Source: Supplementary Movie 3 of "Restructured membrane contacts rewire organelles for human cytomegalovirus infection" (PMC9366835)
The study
The authors measure proteins of membrane contact sites, where organelles sit close together, during virus infections of human cells, and use microscopy to examine contacts of the endoplasmic reticulum (ER) with other organelles during infection with human cytomegalovirus (HCMV).

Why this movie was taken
To view ER and peroxisomes together in live MRC5 human fibroblasts across the HCMV replication cycle. ER is labelled with eGFP-Sec61β (cyan) and peroxisomes with mCherry-PTS1 (red); spots overlapping bright ER can look pale or white. The file joins clips from 0 (uninfected), 24, 48, 72, 96 and 120 hours post-infection (hpi), each 2 min long at 2 s intervals. Whole-cell scale bar 10 µm. A zoomed region of a 120 hpi cell comes at the end; its last frame has two side-by-side greyscale panels, probably peroxisomes (left) and ER (right), though the panels are not labelled individually. Printed comments in some frames are the authors' interpretation.

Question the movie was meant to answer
Do the shape, movement and spatial relationship of peroxisomes and ER differ between time points, and if so how?

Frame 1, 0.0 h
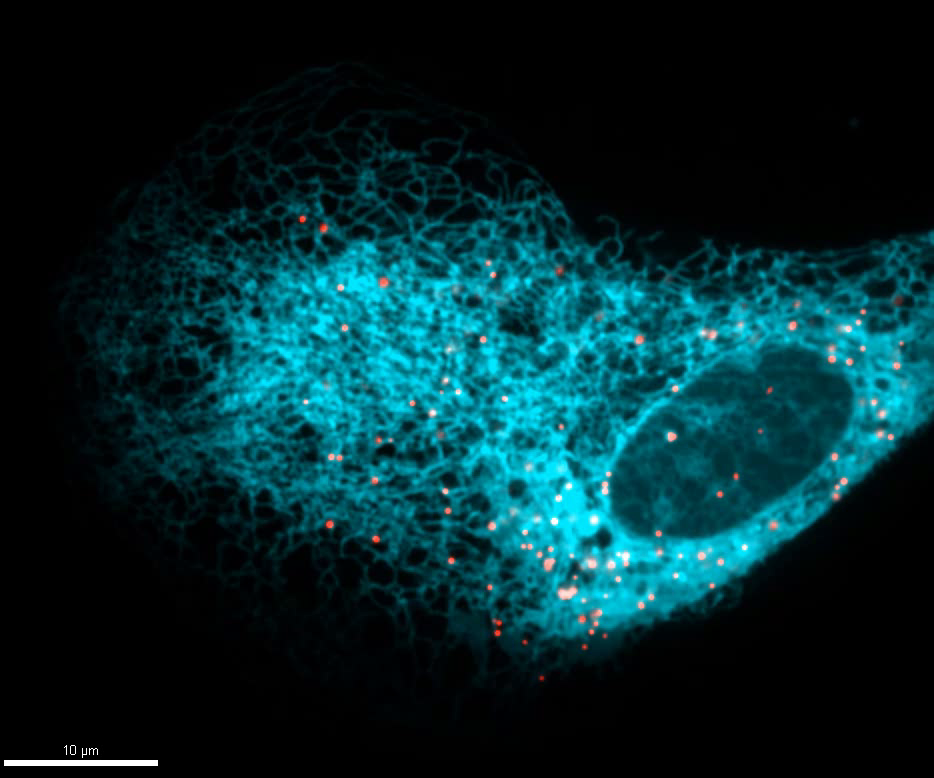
The uninfected MRC5 fibroblast keeps two organelles that share lipid metabolism: a continuous ER and many separate peroxisomes. Sec61β, an ER membrane protein, marks the ER as it wraps the nucleus as the nuclear envelope, packs densely beside it, and thins toward the cell edge into tubules joined at three-way junctions around polygonal gaps. mCherry-PTS1 carries the targeting signal that the receptor PEX5 recognises for import into the peroxisome matrix, so each bright spot is probably an import-competent peroxisome.

In other mammalian cells, tethers such as ACBD5–VAPB hold peroxisomes against the ER, supporting lipid exchange, including plasmalogen synthesis, which begins in peroxisomes and finishes in the ER. Peroxisomes multiply by elongating, constricting and dividing. HCMV needs membrane lipid for its envelope, so the experiment asks whether infection alters these organelles and their association.

At baseline, the peroxisomes are small, mostly round and separate, about half a micrometre across or less, densest beside the nucleus and sparse in the spread lamella. Many lie on or beside ER tubules, but ER fills so much of the cytoplasm that overlap at this resolution cannot prove tethering. Those over the nucleus probably lie above or below it. Movement cannot be judged from one frame.

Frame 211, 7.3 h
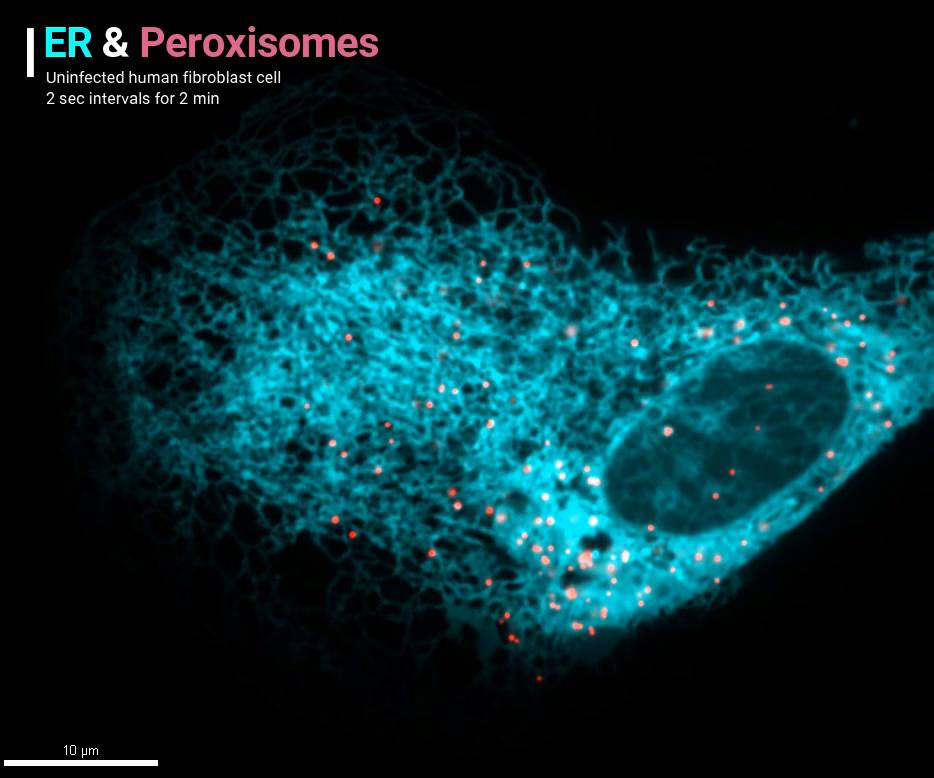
In the uninfected fibroblast, the ER keeps remodelling while most peroxisomes stay small, round and nearly in place. The printed caption gives a 2 min clip at 2 s intervals, so this happened in at most two minutes, not hours. Peripheral ER tubules have shifted, opened and closed polygons, and left free ends along the narrow neck above the nucleus; in other cells this reflects motor pulling on microtubules and atlastin-driven fusion of tubules.

The peroxisomes overlying the nucleus moved less than about half a micrometre and the dense juxtanuclear group persists, whereas some in the lamella shifted by one to two micrometres. One also appears among the sparse tubules of the upper lamella, having either travelled there or come into focus. Mostly confined motion with occasional longer shifts fits ER tethering plus rare microtubule transport, but crowding or drift with the cytoplasm could also confine them. No clear elongation or division is visible, giving a mobile, fragmented baseline for infection.

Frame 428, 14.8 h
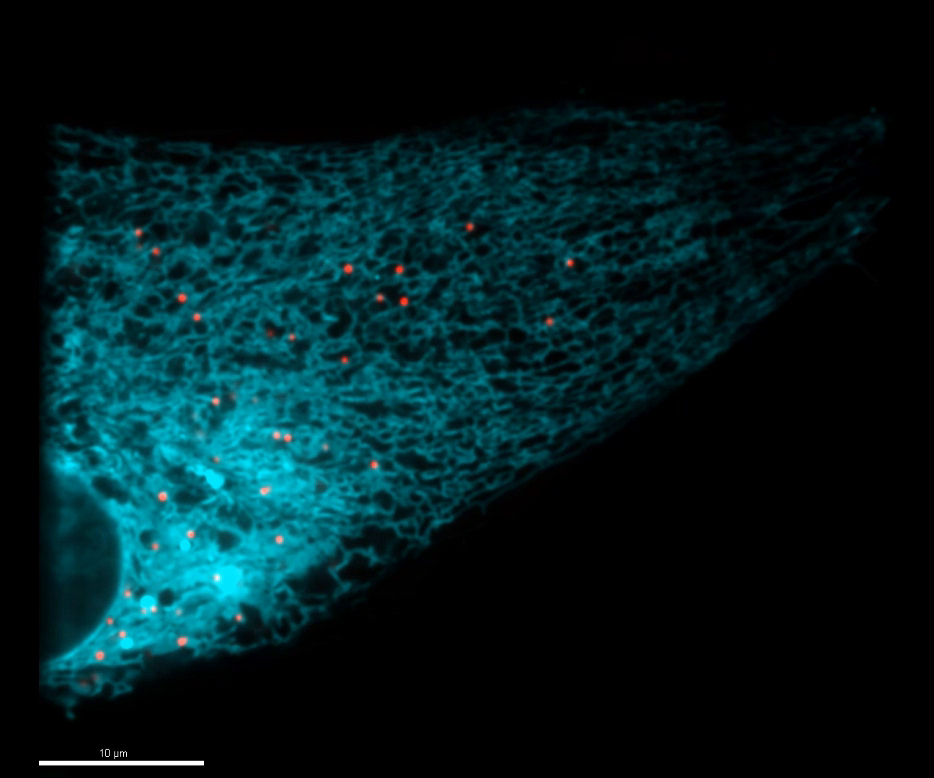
In the uninfected fibroblast, peroxisomes switch between holding a place beside the ER and directed runs that can reverse. The close-up replays the same two minutes in the outer lamella. The marked peroxisome first hardly moves, then travels about 6 µm across several ER polygons toward the nuclear side, mostly within some 20 s (about 0.3 µm/s). It turns back about 3 µm, lingers beside dense ER, and dims away, probably out of focus. A second peroxisome enters, crosses about 2 µm in under 10 s, then stays on one ER strand within about 1 µm. A neighbour stays almost still until late, then shifts about 1 µm. In other work, speeds above 0.24 µm/s are taken as microtubule-driven (PMC5888202), so motors are likely here, opposing ones if the reversal is real transport.

The peroxisomes stay round and on or next to ER tubules. The authors' caption says they track along ER tubules, but both organelles could be following the same microtubules.

The movie then switches to a different cell, probably at 24 hpi from the clip order. Its peroxisomes are still small, round and separate, and its ER is a tubular network reaching the cell tip. Compact Sec61β-rich patches beside the nucleus could be infection-related, overexpressed marker or cell-to-cell variation. Only part of this cell is visible, so numbers cannot be compared.

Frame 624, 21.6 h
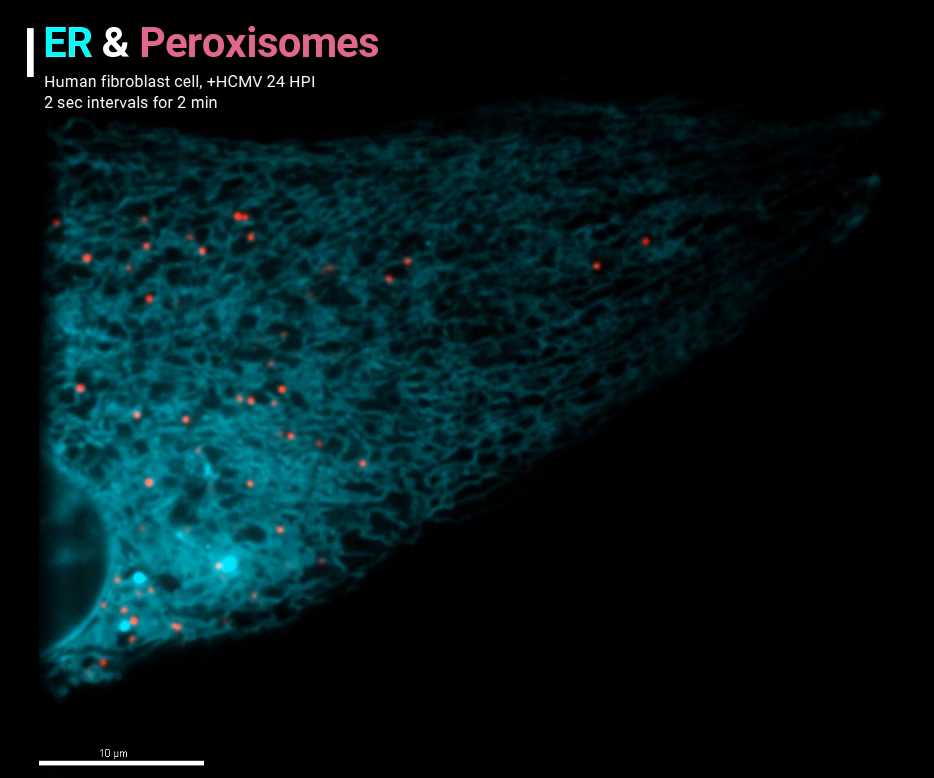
At 24 hpi, now confirmed by the caption, the infected fibroblast still handles these organelles much like the uninfected cell: its peroxisomes remain small, round and separate, and the ER remains a continuous tubular network that rearranges its polygons within this two-minute clip.

Peroxisomes again show two kinds of motion. One stays beside the largest Sec61β-rich patch throughout, and a neighbouring pair above the nucleus stays close for most of the interval, as tethering or crowding would allow. Those in the outer lamella redistribute by several micrometres, some apparently toward the cell tip, probably on microtubules. Two in the upper lamella separate and meet again, which looks more like an encounter than a fission.

The elongated Sec61β patch fades while the rounded ones persist, so it probably dispersed or left focus; general ER dimming is likely photobleaching. At this stage, infection has not visibly elongated peroxisomes or halted their movement, although subtler changes in contact could be missed.

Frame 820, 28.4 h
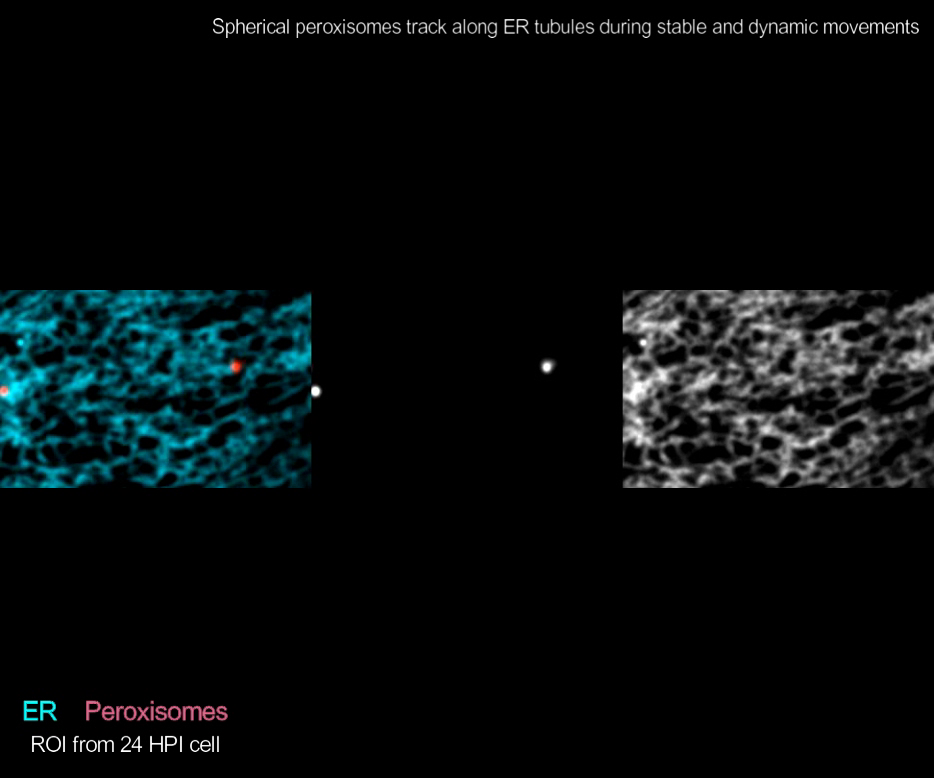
At 24 hpi, this close-up shows one infected fibroblast's peroxisomes switching between staying put and moving in both directions. It replays the same clip in the cell's own orientation. The arrowed peroxisome runs about 7 µm toward the nuclear side in roughly 50 s, crossing several ER polygons. It lingers briefly beside a dense ER region, then runs back outward about 10 µm in some 30 s (about 0.3 µm/s) until it sits next to a neighbour that has shifted only a micrometre or two. Such a reversal suggests opposing motors, probably dynein and a kinesin, rather than diffusion or cytoplasmic drift, since the two neighbours would then move together. The uninfected cell showed a similar reversal, so infection has not visibly changed this transport.

At the end only one peroxisome is seen there, with a faint shoulder. The arrowed one could overlap its neighbour, or could have left and be the one now at the inner edge, so fusion cannot be claimed.

All the peroxisomes stay round and on or beside ER tubules that keep remodelling. Contact during transport is plausible, but the mesh is too dense to separate tethering from shared microtubule tracks.

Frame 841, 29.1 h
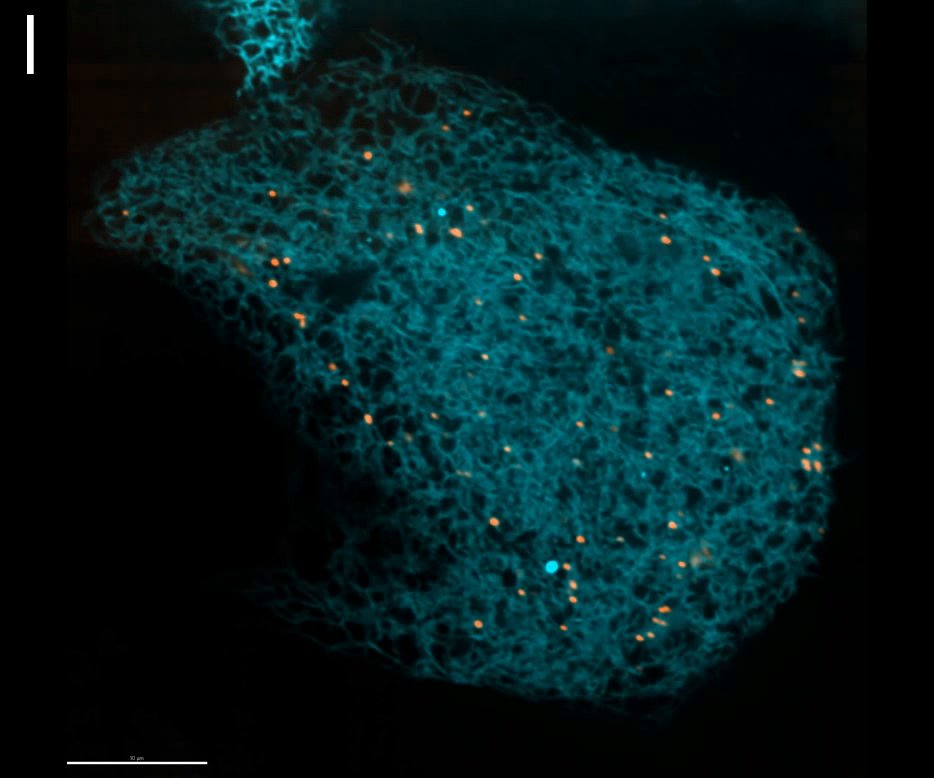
The two peroxisomes in the 24 hpi close-up now look like separate organelles that passed close by, not a fusion. Just before the clip fades, one holds its place while a second lies beyond it, on the side where the faint shoulder had been. This fits overlap followed by separation, although a newly arrived peroxisome could look the same.

The movie then switches to another fibroblast, probably at 48 hpi by clip order but unlabelled. Its ER is a fine, continuous tubular mesh to the margins, with no clear nuclear outline, so the focal plane may lie near the basal surface. Dozens of peroxisomes are still mostly small, separate and round to slightly oval. Several form close pairs or short rows, including a tight group at one edge; these could be recent division products, chance neighbours or peroxisomes sharing microtubules. No long tubular peroxisomes are evident. Different cell shape and focus rule out a number comparison, and movement cannot yet be judged.

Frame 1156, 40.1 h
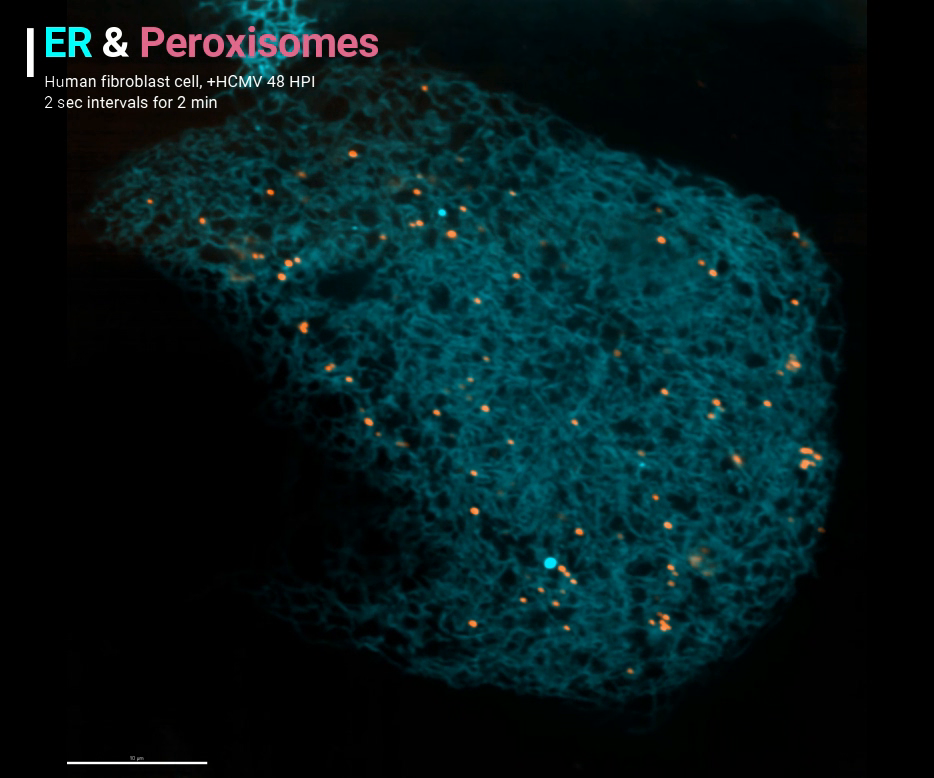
At 48 hpi, now confirmed by the caption, the fibroblast keeps most peroxisomes near fixed positions while small groups keep rearranging. Most that can be followed stay within about half a micrometre over 40 s as ER tubules change around them, so confinement with occasional shifts persists.

At the cell margin, a loose set of about four peroxisomes becomes a tighter group of five or six that repeatedly changes between a ring, rows and a cluster. A row near the lower edge draws into a knot, loosens, and gathers again. Shared microtubules or local ER remodelling could draw them together; the separate lobes argue against fusion, and no division is clear.

Near the base of the narrow cell arm, a group about 2.5 µm across sharpens into a ring of curved and rod-like PTS1 bodies, some over 1 µm long, then blurs again. These are the first shapes here that are not simply round. They could be elongated peroxisomes or rows of unresolved ones, perhaps around a vesicle.

Focus drift contributes, since a smoother oval area, probably the nuclear underside, also appears mid-clip, and it makes counts unreliable. Elsewhere peroxisomes stay mostly round and the ER remains a continuous mesh.

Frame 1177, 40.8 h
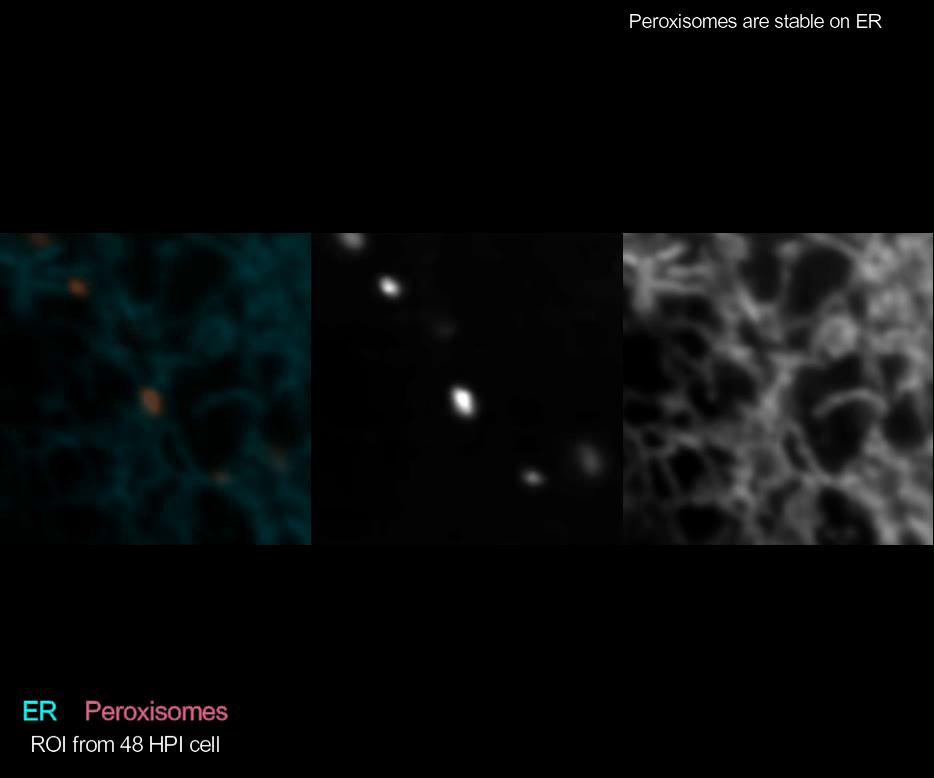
At 48 hpi, the infected fibroblast's peroxisomes are still discrete organelles lying on or against a polygonal ER network. Just before the whole-cell clip fades, the compact group at the cell margin loosens and its members rearrange. This strengthens the case that it is a cluster of separate peroxisomes rather than a fused body, and suggests that clustering can be transient.

In the close-up, the brightest peroxisome overlaps an ER strand between polygons, and a smaller one sits near a junction. This fits ER attachment, though proximity alone cannot prove tethering. The brightest one is slightly oval, which could mean early elongation, two unresolved neighbours or blur from movement; it has no long tubule or constriction. An ER tubule ends freely inside a nearby gap, as in a network still being remodelled, but it has not visibly moved yet.

The authors' caption calls these peroxisomes stable on ER; that needs the rest of the clip, because this view has only just appeared.

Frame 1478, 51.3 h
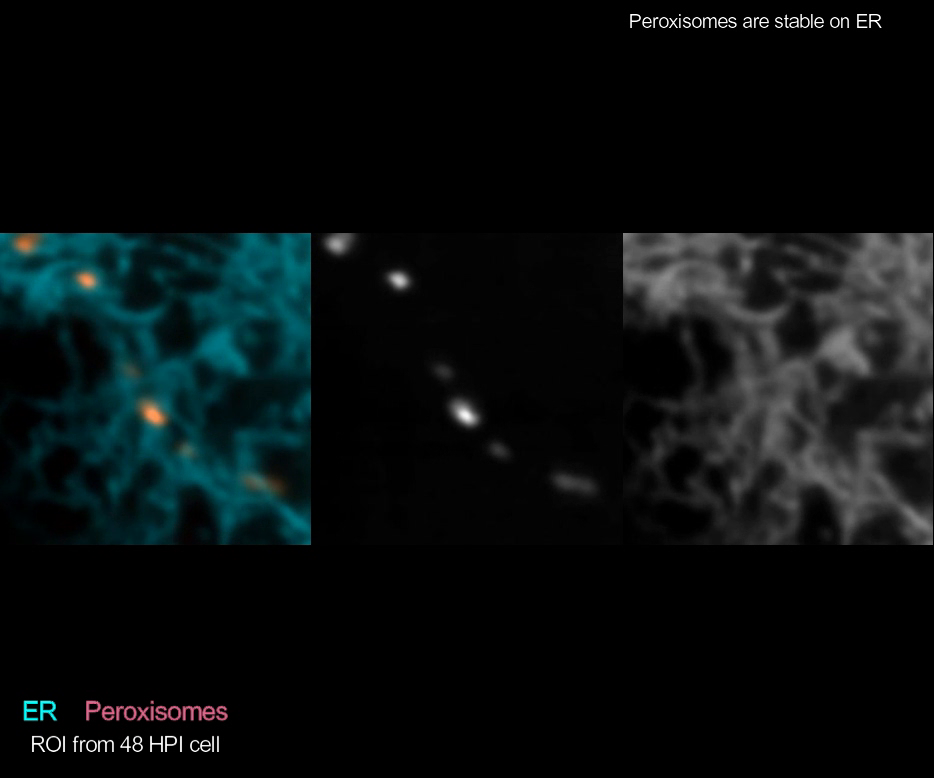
In the 48 hpi close-up, most peroxisomes hold their places for up to two minutes while the ER around them is rebuilt, so the authors' "stable on ER" fits what is seen here. The view replays the same clip at higher magnification. The free-ended ER tubule disappears from its gap and several polygons are redrawn, yet the central peroxisome only wobbles and turns, staying where ER strands converge. A smaller one shifts toward it early, then stays put. Several lie in a row along the same ER strand. Persistent tethering could explain this, but so could anchoring of both organelles to a microtubule.

The central peroxisome alternates between a single oval and a two-lobed shape whose lobes never part. A close pair turning together is likely, though one constricting peroxisome would look similar. At the far end of the row, the body resolves into two separate spots more than once and closes up again, ending as a streak along the ER. That favours two neighbours that stay together over one elongated peroxisome. No new peroxisome is seen to leave, so division cannot be claimed.

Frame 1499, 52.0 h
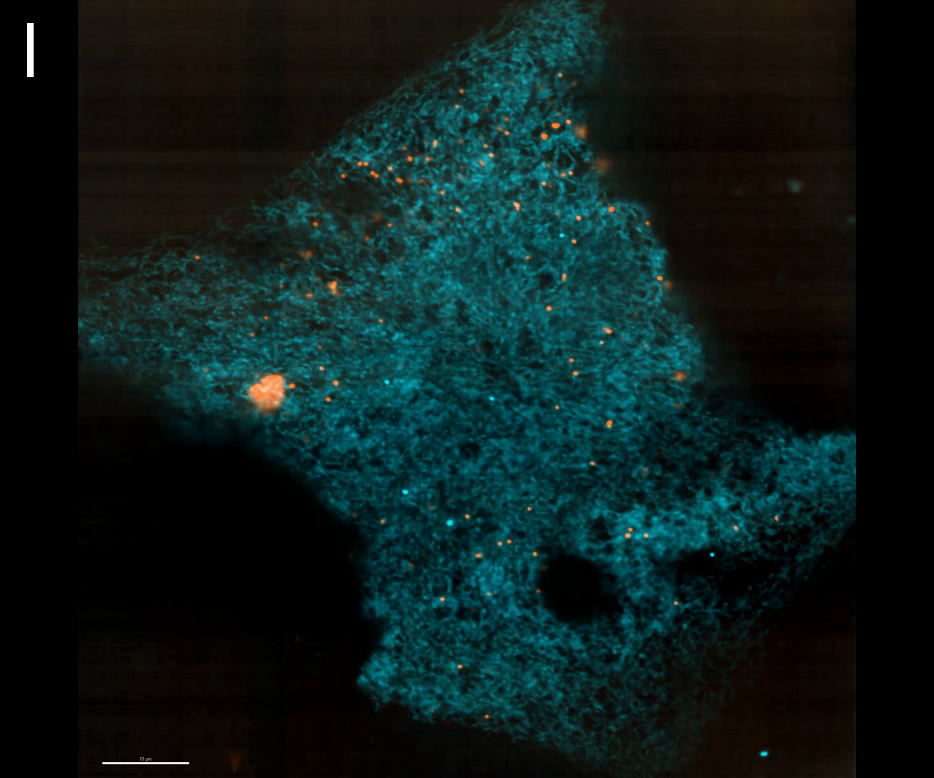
At the end of the 48 hpi close-up, the ER keeps reshaping beside peroxisomes that hold their places: a compact Sec61β-rich patch opens into a loop while the central peroxisome stays put. The farthest peroxisome's streak becomes shorter and blunter, which favours movement, focus change or shifting neighbours over sustained elongation.

The next fibroblast, probably 72 hpi by clip order but unlabelled, has a fine, continuous ER mesh with no clear nuclear outline, again suggesting a near-basal plane. Its peroxisomes are still mainly small and round, with some pairs and short rows, and are unevenly distributed across the cell. New here is a lobed mass about 4 µm wide near one margin, rich in mCherry-PTS1. It could be packed peroxisomes, aggregated marker or material in a lysosome. A round area about 8 µm across excludes both organelles, perhaps a vacuole or a gap in the cell. Neither feature can be tied to infection from one cell, and movement cannot yet be judged.

